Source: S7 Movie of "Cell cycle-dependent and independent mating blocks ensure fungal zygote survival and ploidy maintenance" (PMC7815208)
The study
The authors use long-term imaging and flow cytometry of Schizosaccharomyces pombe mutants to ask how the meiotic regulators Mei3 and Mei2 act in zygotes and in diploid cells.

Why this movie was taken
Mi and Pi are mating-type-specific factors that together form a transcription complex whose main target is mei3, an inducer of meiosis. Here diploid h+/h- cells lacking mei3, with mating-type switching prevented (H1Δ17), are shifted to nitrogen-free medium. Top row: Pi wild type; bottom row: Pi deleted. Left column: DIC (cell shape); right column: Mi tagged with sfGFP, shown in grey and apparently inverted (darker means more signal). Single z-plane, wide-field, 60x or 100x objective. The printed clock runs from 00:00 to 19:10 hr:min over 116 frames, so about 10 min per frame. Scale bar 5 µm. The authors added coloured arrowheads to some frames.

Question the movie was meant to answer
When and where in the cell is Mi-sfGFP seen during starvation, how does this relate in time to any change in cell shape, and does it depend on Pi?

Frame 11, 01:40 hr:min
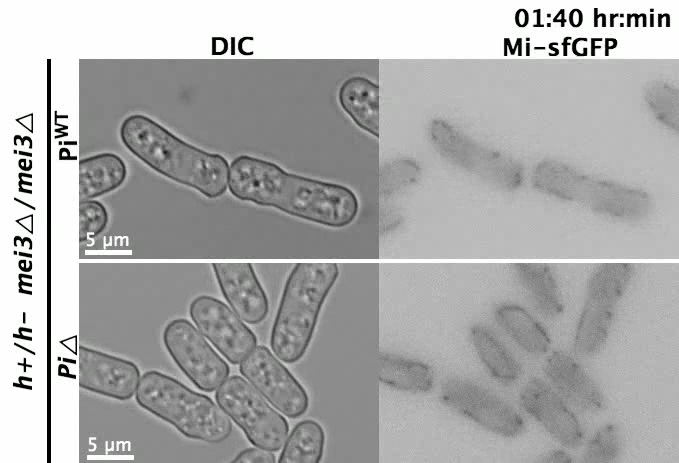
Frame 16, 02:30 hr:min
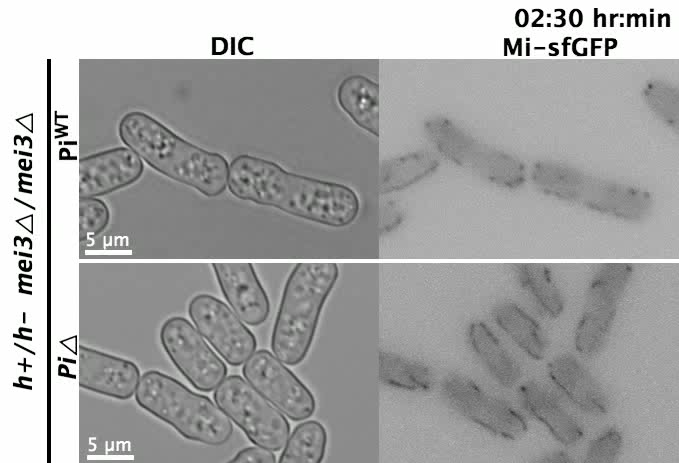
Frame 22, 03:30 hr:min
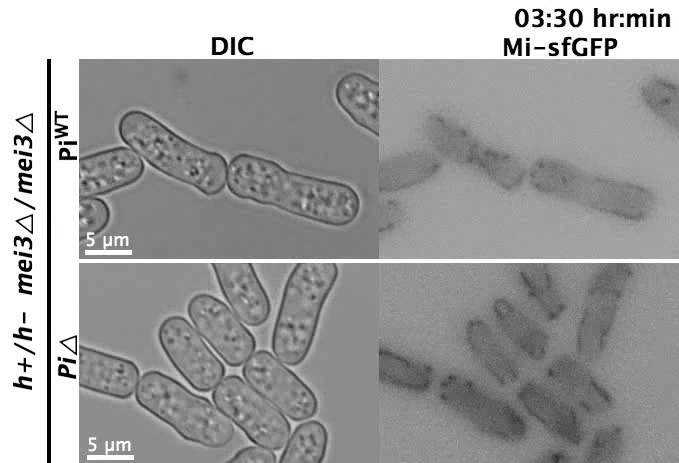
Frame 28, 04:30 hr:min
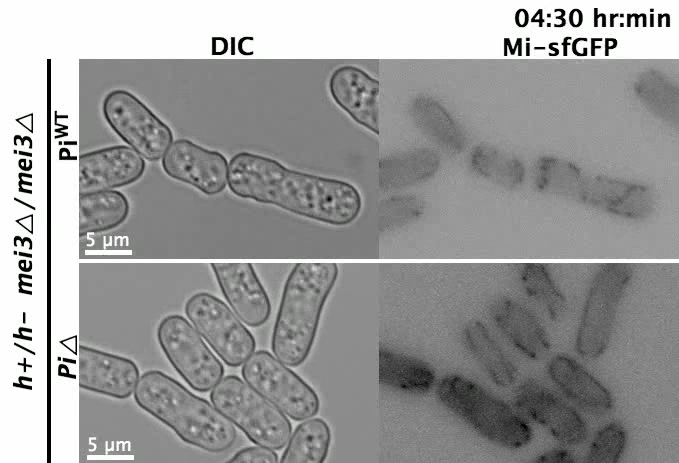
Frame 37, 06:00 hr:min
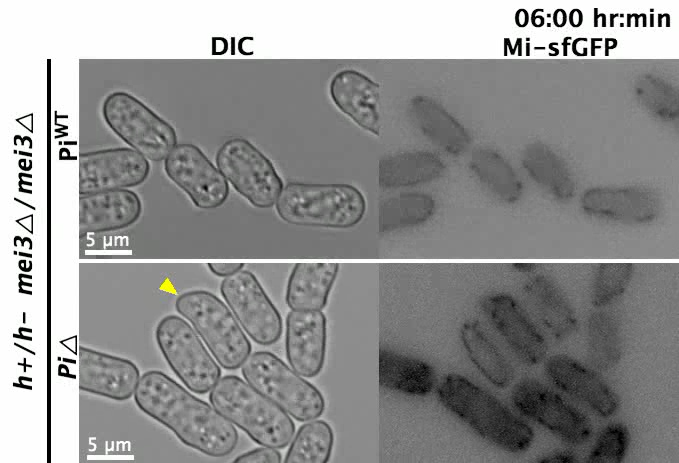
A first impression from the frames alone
Mi onset seems to follow each cell's last division, not time since starvation. Seen: in PiΔ the left-edge cell divides about 01:10 and both daughters gain Mi from about 03:30. The long upper-right cell divides about 06:00 and a daughter gains Mi between about 09:00 and 11:00. In PiWT, cells born about 05:30 show nuclear Mi at 06:40 and 07:40, and those born about 04:00 show it at 07:10 and 09:10-09:40. No visible cell expresses Mi and then divides. Known: mating differentiation normally starts from G1, and CDK opposes Ste11. Inference: the apparent earlier onset in PiΔ may reflect its earlier last division and not loss of Pi. The varied PiWT lags and a late PiΔ responder with no visible division show that division is not the whole clock.

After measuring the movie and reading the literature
Starved yeast finish dividing before switching on Mi
In these starved diploid yeast, none of the 11 tracked cells that switched on the mating factor Mi was seen to divide afterwards, but the wait after the last division varied by hours even between sisters and some cells that divided again never switched it on, so the last division looks like a gate and not a clock.

Fission yeast starved of nitrogen finish dividing, stop in G1 and then turn on mating genes. The first reader proposed that Mi onset is timed by each cell's last division, which would explain why cells lacking Pi look early.

The decisive tests, a cell-cycle marker beside Mi-sfGFP and a Cdc2 block, cannot be run on these movies. The test that could be run went against a clock. Onset must follow the last division in any cell that does not divide again; shuffles obeying only that rule give a mean correlation of 0.78, so the observed 0.93 over six families has p=0.17.

I tracked 14 cells with visible births after subtracting the drifting background and dropping blurred frames. Eleven induce Mi; none is seen to divide afterwards. One suspect rose just before dividing, but the rise was at mid-cell and gone in its daughters. Onsets are 3.8-5.5 h for PiΔ cells born at 1.2-1.7 h, 8.8 h for one born at 6 h, and 7.2-9.2 h for WT cells born at 4.2-5.5 h. Within WT the trend reverses. The late PiΔ cell said to have no division has one, at the crop edge. Three of 14 never reach threshold, including both daughters of a PiΔ cell that divided again while its sister had Mi on at 3.8 h.

S6, with a different mating reporter, repeats the gate and not the clock. No inducing cell divides afterwards in mei3Δ mei2Δ (0 of 12) or mei3Δ (0 of 6). But lag is 1.2-5.2 h, no tighter than time since starvation (SD 1.17 against 1.20 h). Eight daughters of re-dividing cells stay dark. This is not general: four WT cells in S7 and mei2Δ cells in S6 induce after a late division, and one mei3Δ cell stays dark without re-dividing.

So leaving the division cycle probably permits induction and something unmeasured sets the wait. The paper already holds the gate: G1 as the permissive phase for Ste11, 2C arrest in mei3Δ diploids, no division after reporter induction, and asynchronous Mi. PMC9820488 describes divisions, then G1 arrest, before quiescence or mating. Only the alignment to division and the silent daughters are additions, from few families.

The caution about Pi is sound. The strain table lists only the Pi+ strain for S4E, where about a quarter of cells induce Mi at 200-350 min, as early as PiΔ here. Early onset therefore does not require Pi loss; whether division timing explains the difference between rows is untested.

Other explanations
1. Time since shift alone (about 10%). For: S6 onset SD equals lag SD (1.20, 1.17 h); ordering-constrained tests are not significant. Against: late-dividing S7 families are late; 0 of 11 divide after onset.
2. Cell size, position or local pheromone sets the wait on top of gating (about 35% as contributor; not measured). For: sister gaps; small re-divided daughters are dark. Against: four larger WT cells from a second visible division all induce.
3. Pi loss advances onset (about 20%). For: the five earliest S7 cells are PiΔ. Against: PiΔ R1 and T are late; Pi+ cells reach the same early times in S4E.
4. Artefact in onset order (under 5%): drift and defocus handled; contrast differs between rows, and nuclear versus diffuse signal makes the thresholds not fully comparable.
5. Dark lineages lost mating-type heterozygosity (about 10%). For: one S6 mei3Δ cell is dark for 24 h with no visible re-division. Against: in S7 the dark M2-upper's sister induces.

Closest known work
Nearest: PMC7815208 (opened), the source: G1 gating, asynchronous Mi, no division after reporter induction in mei3Δ diploids. What is left as new is only the per-cell alignment of Mi onset to last division, with its wide lag, and the silent re-divided daughters. PMC9820488 (passages opened): starved cells divide twice without growth, then arrest in G1 before quiescence or sexual differentiation; no per-cell mating-factor timing in the passages read. PMC7013402 (review, passages opened): Rum1-dependent G1 arrest, from which cells become quiescent or differentiate. PMC2901329 (passages opened): nitrogen loss gives G1 arrest and Ste11 induction. PMC11750111 and PMC5760542: seen in searches, not opened.

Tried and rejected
Fixed lag after division: rejected (sister gaps, reversed WT order, silent daughters). Raw correlation as proof: rejected. M2-upper as a Mi-positive cell that divides: tested and rejected, the rise is at mid-cell. 'A second division forecloses induction' as a general rule: rejected by 4 of 4 WT cells in S7 and mei2Δ in S6. Neighbour glow as the cause of M2-upper's rise: not favoured, its upper half stays flat while the neighbour keeps brightening. Left out: WT cells LL1/LL2 and PiΔ cell BR, divisions not visible.

